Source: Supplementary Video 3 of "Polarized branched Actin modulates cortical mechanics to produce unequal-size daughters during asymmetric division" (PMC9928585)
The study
The authors film sensory organ precursor (SOP) cells dividing in dissected Drosophila pupal nota. Each SOP divides into an anterior PIIB and a posterior PIIA daughter. They alter Actin regulators at chosen cell poles, using nanobodies or light, and examine cortical Actin and daughter-cell size.

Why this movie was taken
It is an optogenetic test at one pole. The SOP expresses Lifeact-CRY2-mCherry (red, labels Actin) and CIB1-GFP-Arpin (not displayed) under the Neuralized promoter. Arpin inhibits Arp2/3, which drives branched Actin polymerization. Blue light makes CRY2 and CIB1 bind, bringing Arpin to Actin in the lit region. The blue box, labelled posterior pole, marks the illuminated area (right side); illumination starts at anaphase onset and is repeated after each 3D stack. Single panel, probably a maximum projection. The printed clock appears to be min:s, from -01:09 to 06:49; its zero is not defined in the caption. Scale bar 5 µm.

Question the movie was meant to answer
Does recruiting Arpin to the posterior pole during division affect cortical Actin and the relative sizes of the two daughters, and if so how?

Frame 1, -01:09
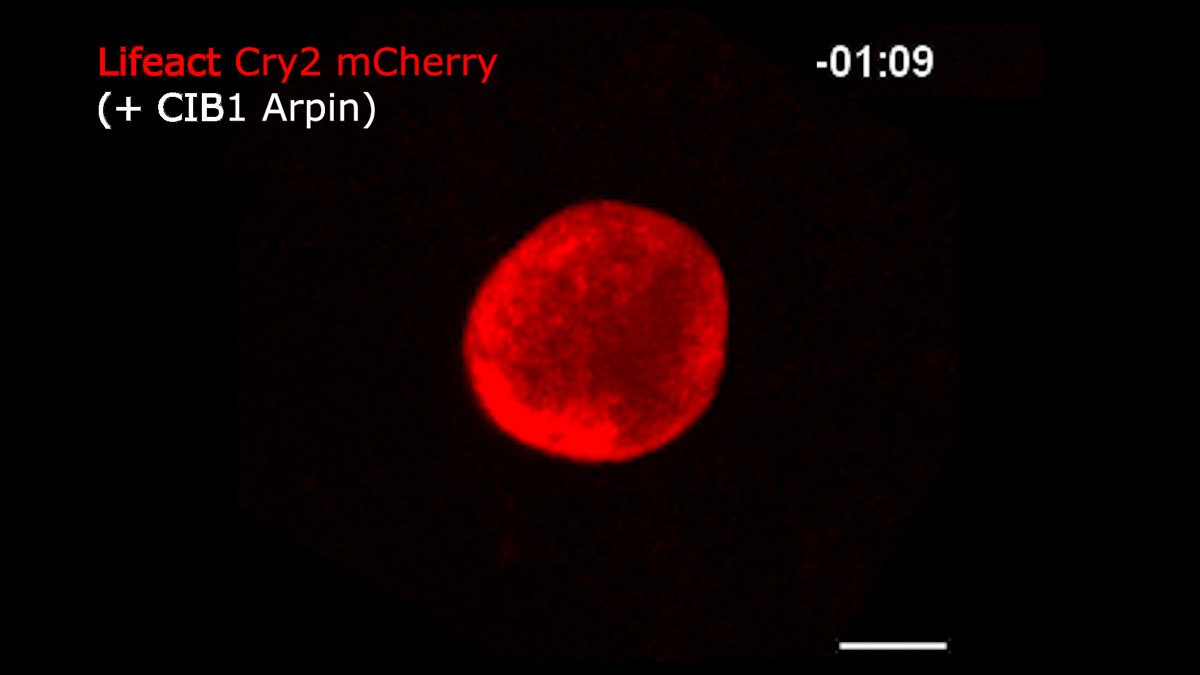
The sensory organ precursor has rounded up for mitosis, supported by a continuous Actin cortex beneath its membrane. It measures just under 13 µm across and shows no furrow or elongation, so it is probably in metaphase, just before anaphase; chromosomes are not labelled. Only this cell drives the Neuralized promoter, so its epithelial neighbours remain dark.

From other work, Par proteins polarize this cell so that Numb collects anteriorly and enters PIIB, while posterior PIIA is normally larger. At anaphase, the spindle positions an actomyosin ring, and pressure inside the cell pushes on both poles. How far each pole expands depends on its cortex, where Arp2/3 builds branched Actin and myosin generates tension. Arpin inhibits Arp2/3, so recruiting it to posterior Actin tests whether branched Actin there helps set daughter size.

No illumination box is present yet, making this the baseline. Lifeact already labels the cortex unevenly: Actin is densest along one anterior-to-lateral flank, while the posterior rim is about a fifth weaker than the anterior one. In the paper's unmanipulated SOP (Supplementary Video 1) the rounded cell is instead brighter posteriorly. The reversed start here precedes the targeted light; it could reflect cell-to-cell variation, cell tilt in the projection, or some binding in the dark, so later posterior changes must be judged against this starting level.

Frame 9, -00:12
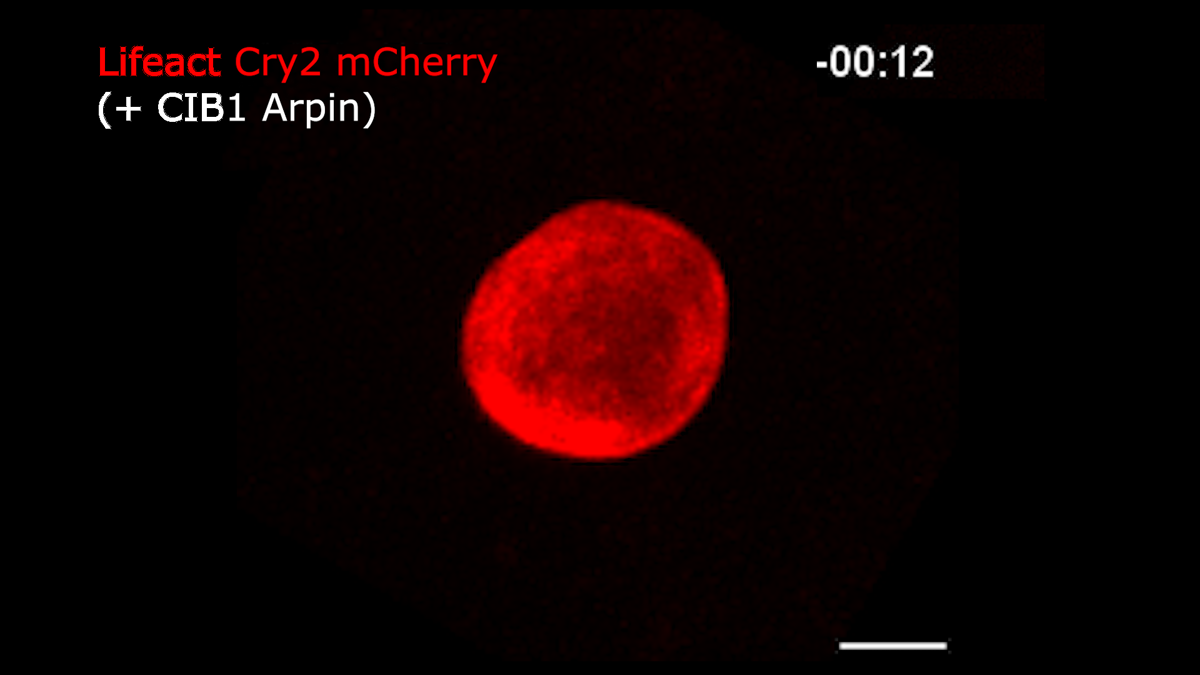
The sensory organ precursor holds its rounded mitotic shape for nearly another minute: it neither elongates nor furrows, so it has probably not yet begun visible anaphase. The shape is presumably a balance between internal pressure and cortical tension. One anterior-lateral flank flattens very slightly, which could reflect local tension or a neighbour pressing on it, but there is no matching constriction on the opposite side to suggest a cytokinetic ring.

The dense Actin patch stays on the same anterior-to-lateral flank while the fine Lifeact texture changes from frame to frame. Filaments probably turn over within a stable, uneven cortex, although noise contributes to that texture. The posterior rim remains continuous and is, if anything, a little sharper, so posterior Actin is not being lost before Arpin is recruited. With no illumination box yet, this steadiness strengthens the baseline: a later posterior drop could not simply continue an existing decline.

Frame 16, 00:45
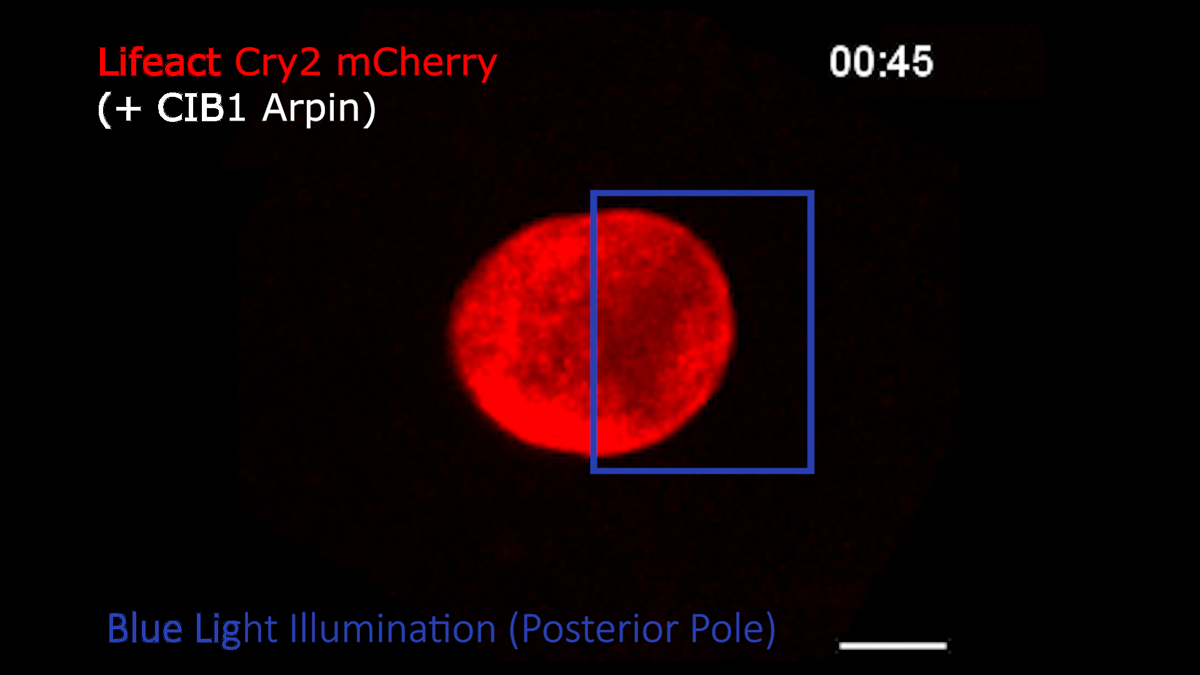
The sensory organ precursor enters anaphase, changing from a rounded cell into one lengthening along its anterior-posterior axis. Illumination begins at clock 00:00, so zero probably marks anaphase onset. Over the next 45 s the cell grows from roughly 13 to 14 µm long and narrows by about half a micrometre, with the anterior pole advancing about twice as far as the illuminated posterior one. Spindle elongation and early equatorial contraction probably drive this together. By the end, one lateral flank dips very slightly near the equator, perhaps the first sign of a furrow; the opposite flank shows no clear dip yet.

Arpin should now be binding posterior Actin, but its recruitment is not displayed. The posterior Lifeact rim does not fall in these first 45 s: it strengthens slightly, while the anterior tip's rim begins to fade by about 15%. The two poles therefore converge, and Lifeact rises instead toward the middle of the cell and along the dense flank. That may reflect normal anaphase Actin flow or assembly at the equator. Either Arpin has not yet accumulated enough to act, or existing filaments take longer than this to turn over.

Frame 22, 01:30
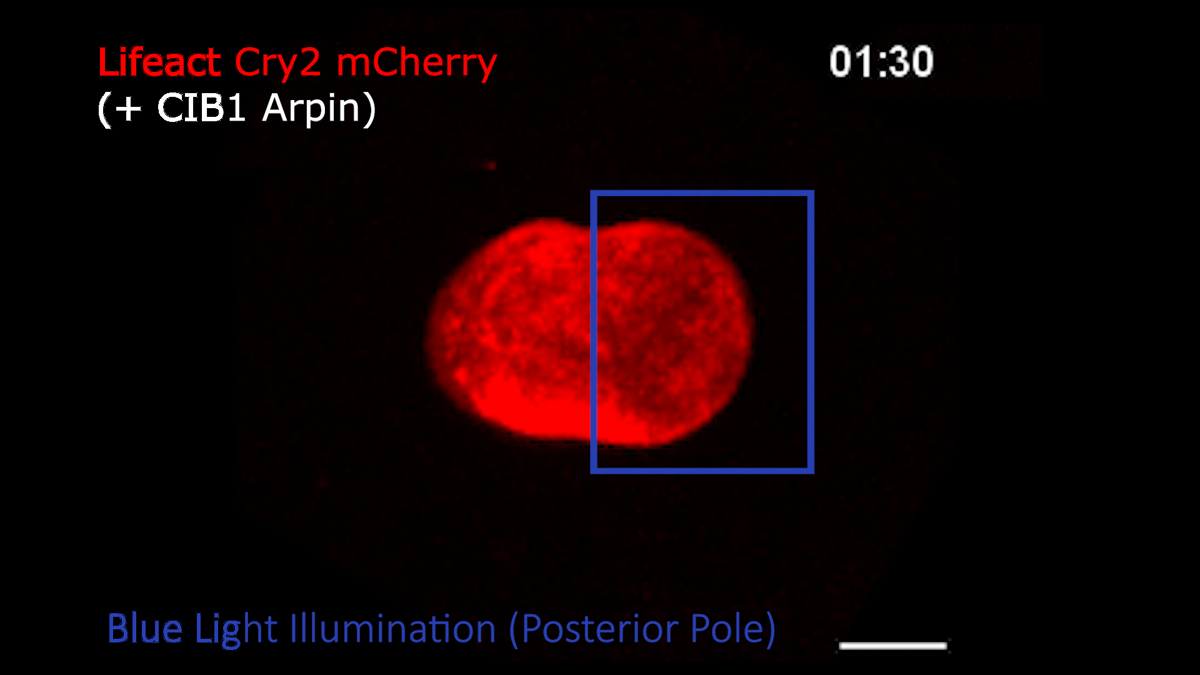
The sensory organ precursor moves from anaphase elongation into early cytokinesis. The slight dip noted earlier was indeed the furrow: it deepens steadily into an equatorial notch, while the opposite, Actin-rich flank only flattens and begins to curve inward by the end. Ingression is therefore lopsided so far, perhaps because the ring assembles or anchors unevenly around the cell.

The cell lengthens from about 14 to 15.5 µm and narrows by about 1 µm, with both poles advancing roughly equally. Ring contraction and spindle elongation probably push contents poleward. The future PIIB side tapers, whereas the future PIIA side stays broad and round.

Lifeact now drops along the illuminated posterior rim, by about a quarter in 45 s, as Arp2/3 inhibition would predict. The unlit anterior tip fades by a similar fraction while the dense lateral patch remains near the equator, so flow toward the furrow or polar disassembly must also be at work. The unmanipulated SOP (Supplementary Video 1) helps separate the two: at a similar shape its anterior tip is also dim, but its posterior rim holds its Actin and stays about 1.4 times brighter than the anterior one. Posterior loss is thus the unusual part here, and it fits Arpin, with no disproportionate posterior expansion.

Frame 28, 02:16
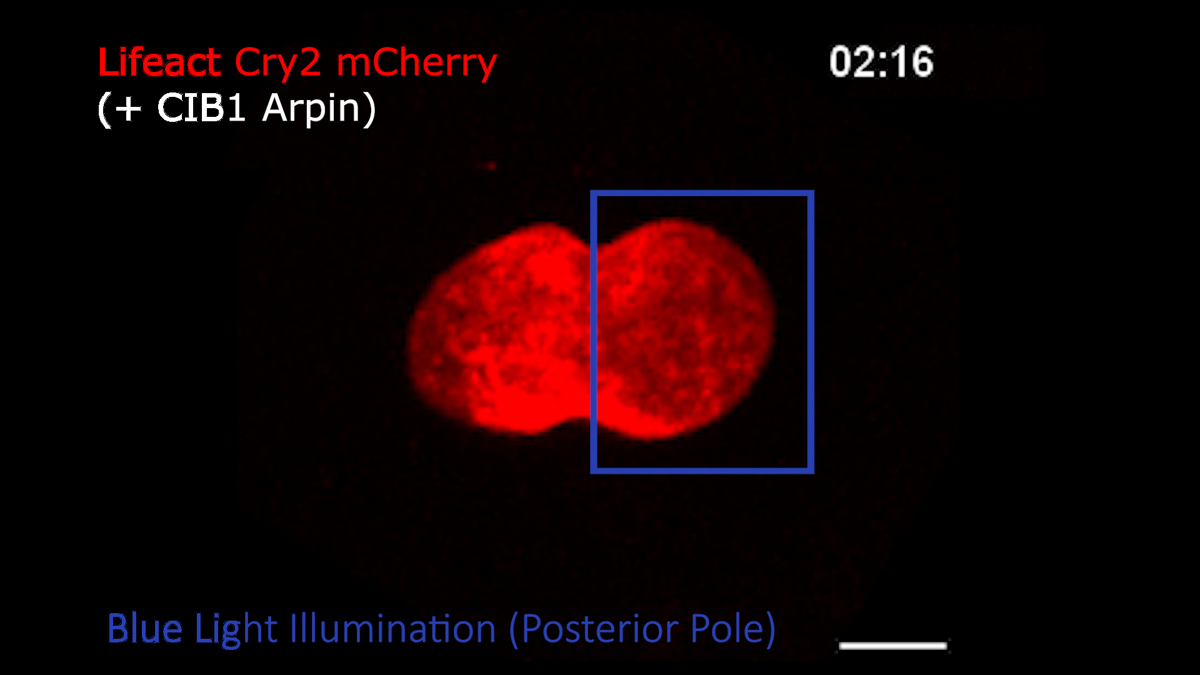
The sensory organ precursor is now closing a two-sided cytokinetic furrow. The Actin-rich flank, which had only flattened, indents clearly by about 01:53 and then keeps pace with the first notch, so the earlier lopsidedness was mostly a delay on that side. The waist narrows from roughly 10.3 to 8.6 µm while the cell lengthens from about 15.5 to 17.4 µm, consistent with a myosin-driven ring squeezing cytoplasm toward both poles.

Lifeact keeps clearing from the anterior tip and stays concentrated in the anterior cortex beside the furrow, and along the dense flank on both sides of it. This probably reflects cortical flow toward the ring or polar disassembly. The illuminated posterior rim falls by another fifth and is now barely brighter than the anterior one. General fading cannot explain this, because signal over the whole cell does not drop. In the unmanipulated SOP (Supplementary Video 1), at a similar stage, the posterior rim is about 1.6 times the anterior one, so the posterior Actin enrichment normally present is missing here, as expected if Arpin blocks Arp2/3.

Each pole advances about 1 µm. The future PIIA remains slightly broader and rounder than the tapered future PIIB, with no runaway posterior swelling so far.

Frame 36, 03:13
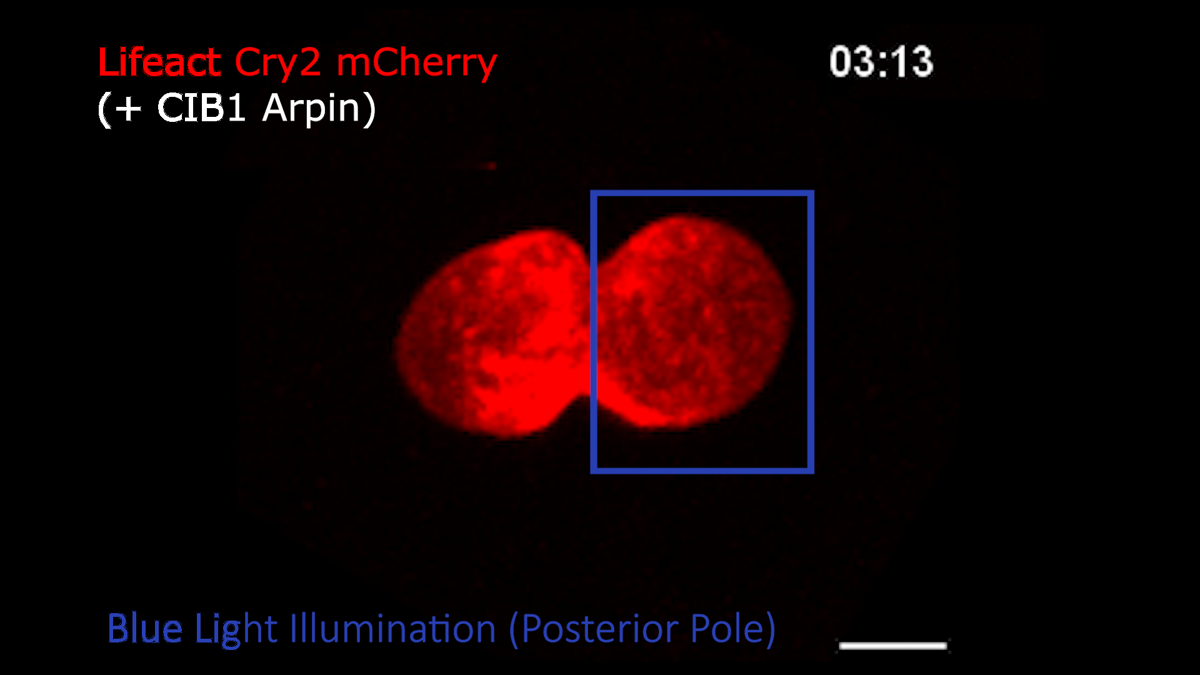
The sensory organ precursor keeps constricting its ring, turning the notched cell into two lobes joined by a broad waist: a nearly spherical future PIIA and a still tapered future PIIB. The waist narrows steadily from about 8.6 to 7 µm while both flanks close in, and the cell lengthens from about 17.4 to 18.7 µm. The cytoplasm is therefore probably still shared, so pressure can still shift volume between the future daughters.

Lifeact becomes more sharply partitioned. In the future PIIB it gathers into a dense band beside the furrow as the unlit anterior tip clears, which fits continuing cortical flow toward the ring. The illuminated future PIIA is dim over most of its surface, keeping mainly a crescent along the Actin-rich flank. The two polar rims now match in Lifeact. The anterior-rich starting pattern may contribute, but loss of the normal posterior excess fits Arpin limiting branched Actin.

The posterior pole now advances slightly farther than the anterior one (roughly 0.8 versus 0.6 µm), perhaps because its cortex yields more easily. The difference is small, and the lobes stay close in projected size, although PIIA is normally the clearly larger daughter.

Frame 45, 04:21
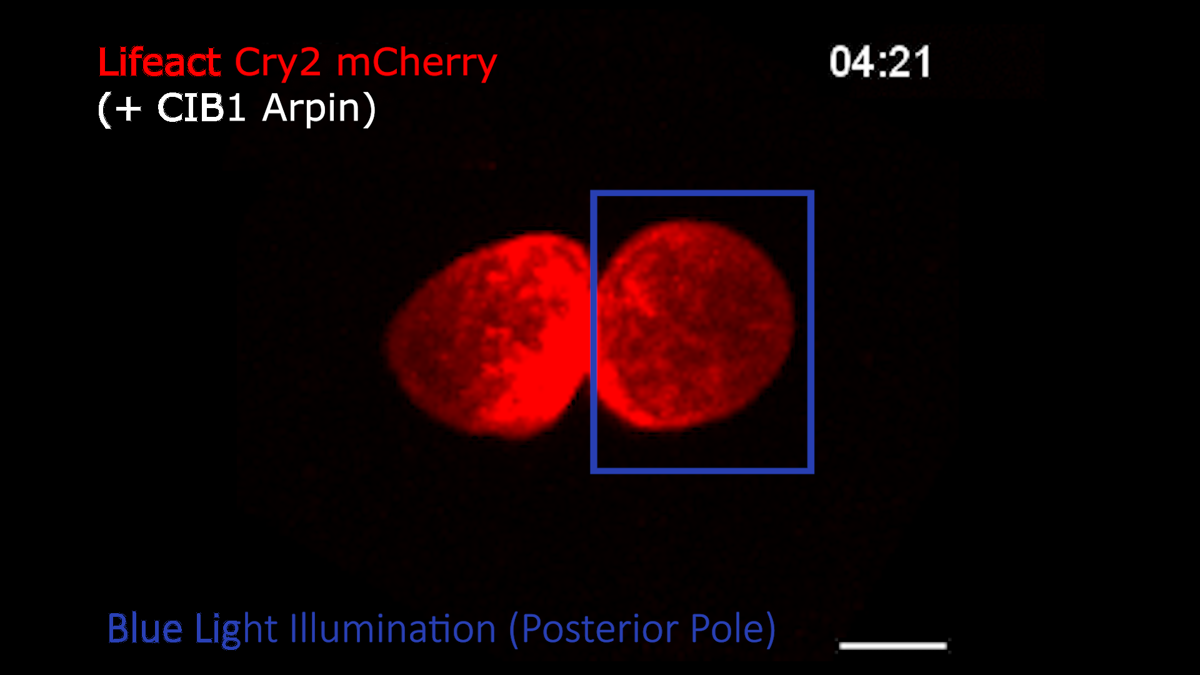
The dividing sensory organ precursor finishes most of its visible furrowing and polar expansion. The outlined waist shrinks from about 7 to just over 6 µm by 03:47 and then stays there, and the cell lengthens only about 0.6 µm. The illumination outline partly hides the junction, and in projection the abutting lobes can mask a ring that is still closing underneath, so the width of any open bridge cannot be read.

The future PIIB keeps compacting its Actin against the furrow: its dense Lifeact band retreats from the pole and the cleared anterior cap widens. Continued flow toward the ring, or disassembly at the pole, would explain this. The cleared tip becomes more pointed and moves forward about 0.4 µm, while the illuminated posterior pole moves about 0.2 µm. The posterior lead suggested last time has therefore not persisted, weakening the idea of a particularly yielding posterior cortex.

The future PIIA stays dim and round, with modest Lifeact near the furrow and a crescent along one flank that slowly strengthens. The two daughters are now equal in projected area to within a few percent. In the unmanipulated SOP (Supplementary Video 1), the posterior lobe is about 1.7 times the anterior one at this stage. The usual size difference is thus nearly absent in this illuminated cell, though one cell of each and unseen depth limit the comparison.

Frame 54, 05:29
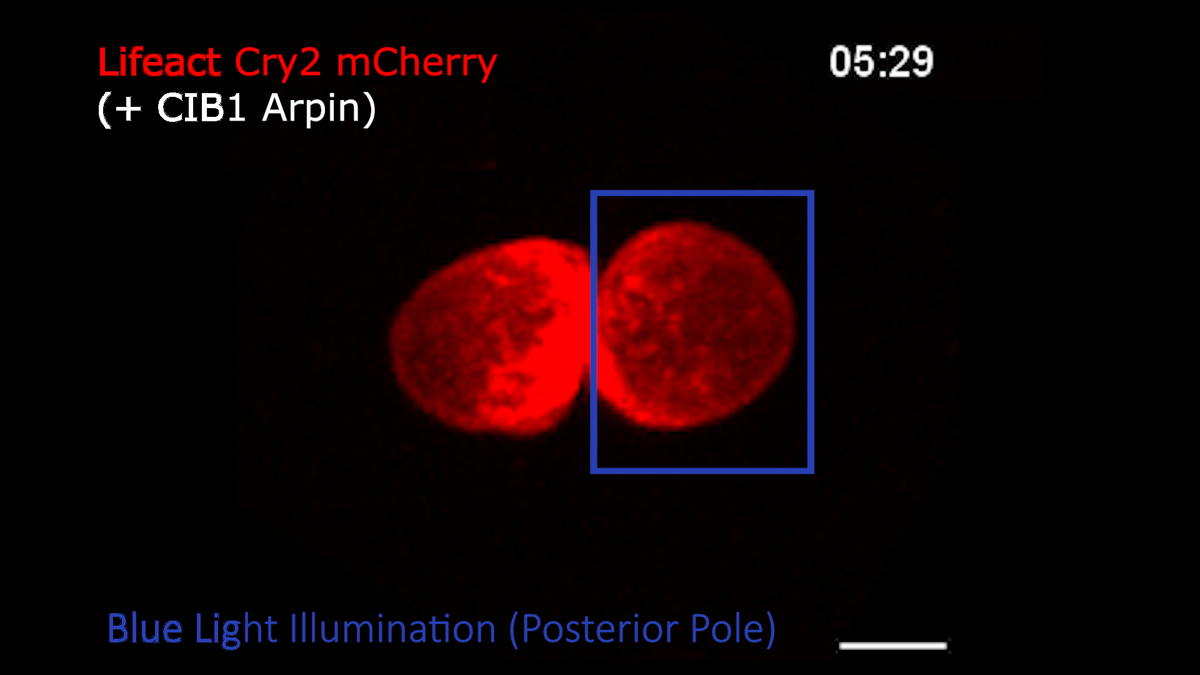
The dividing sensory organ precursor stops elongating and settles into two daughter lobes. It reaches its greatest length, about 19.5 µm, near 04:55 and then slips back to about 19.2 µm, mostly because the future PIIB tip relaxes from a point into a rounder cap. The illuminated posterior pole barely moves. Spindle- and ring-driven pushing has probably ended, letting cortical tension round up the anterior pole. The clefts beside the junction deepen no further and begin to grow slightly shallower, but the outline hides the junction, so abscission cannot be judged.

In the future PIIB, Lifeact remains a continuous dense band against the sister interface, consistent with Actin held at the new contact; the band is at the display's brightest level, so further build-up would not show. The future PIIA keeps patches and a flank crescent near the furrow, while its posterior surface dims slightly, about as much as the whole cell's signal does, and retains a thin rim.

Despite its weak Actin, PIIA holds a steady size, about 9.2 µm long and 10 µm broad, against roughly 9.9 by 9.6 µm for PIIB. The near-equal sizes therefore persist, which is compatible with reduced posterior expansion under Arpin, but a single projected cell cannot prove it.

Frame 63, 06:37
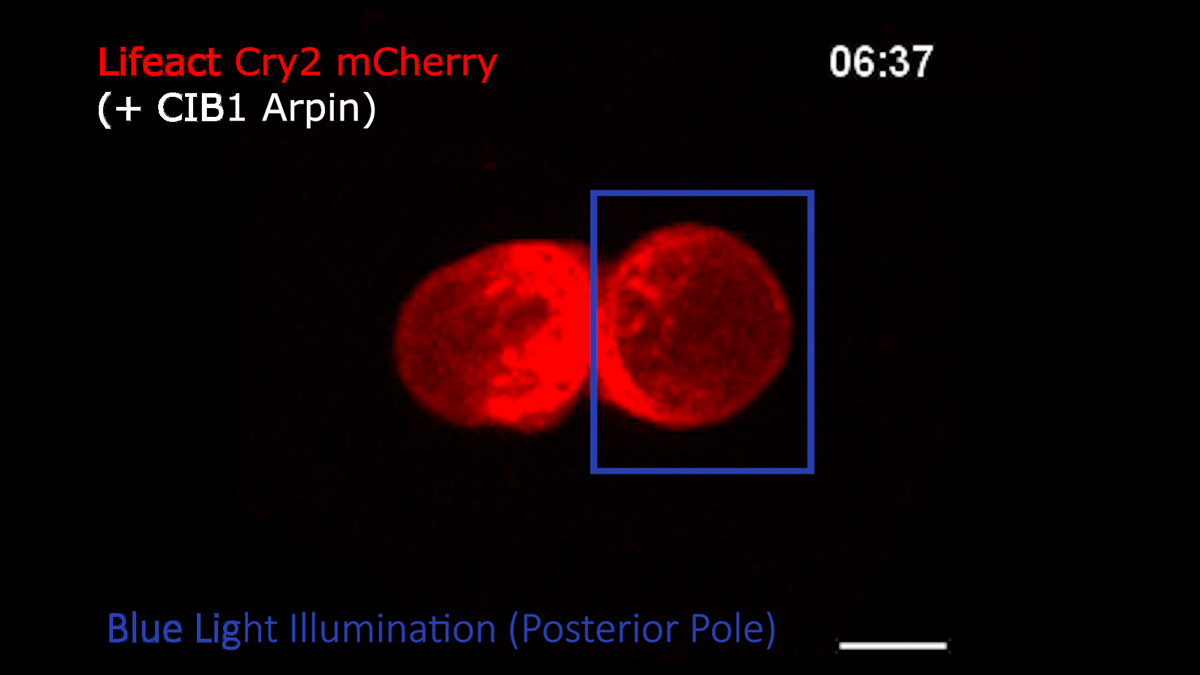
The two daughters are now relaxing and pressing together after furrowing has stopped, with Actin remodelling around their new contact. The pair shortens slightly, from about 19.2 to 18.9 µm, as both poles draw in by 0.1-0.2 µm. Meanwhile the clefts flanking the junction become shallower, especially by the end. The daughters are probably widening their adhesive contact as cortical tension rounds them up.

In the illuminated PIIA, Lifeact fades by about 15% across the middle of the cell, while the already dim posterior pole changes little. The crescent facing its sister strengthens along the Actin-rich flank, with curved strands just behind it. PIIA now resembles a dimmer version of PIIB, whose dense band persists at the interface. In other work, WASp and Arp2/3 build an Actin-rich structure at this interface [PMC11240559], and in the unmanipulated SOP (Supplementary Video 1) the contact also becomes the brightest Actin in the pair. Its presence inside the lit region suggests that Arpin inhibition is incomplete there or that formins contribute, although overlap with PIIB in projection could add signal. PIIB's cleared tip brightens slightly at the very end, perhaps as its polar cortex starts to recover.

The thin posterior rim survives. PIIA stays a little broader, about 9.8 against 9.3 µm, but shorter than PIIB, so their projected areas remain within a few percent, without late swelling.

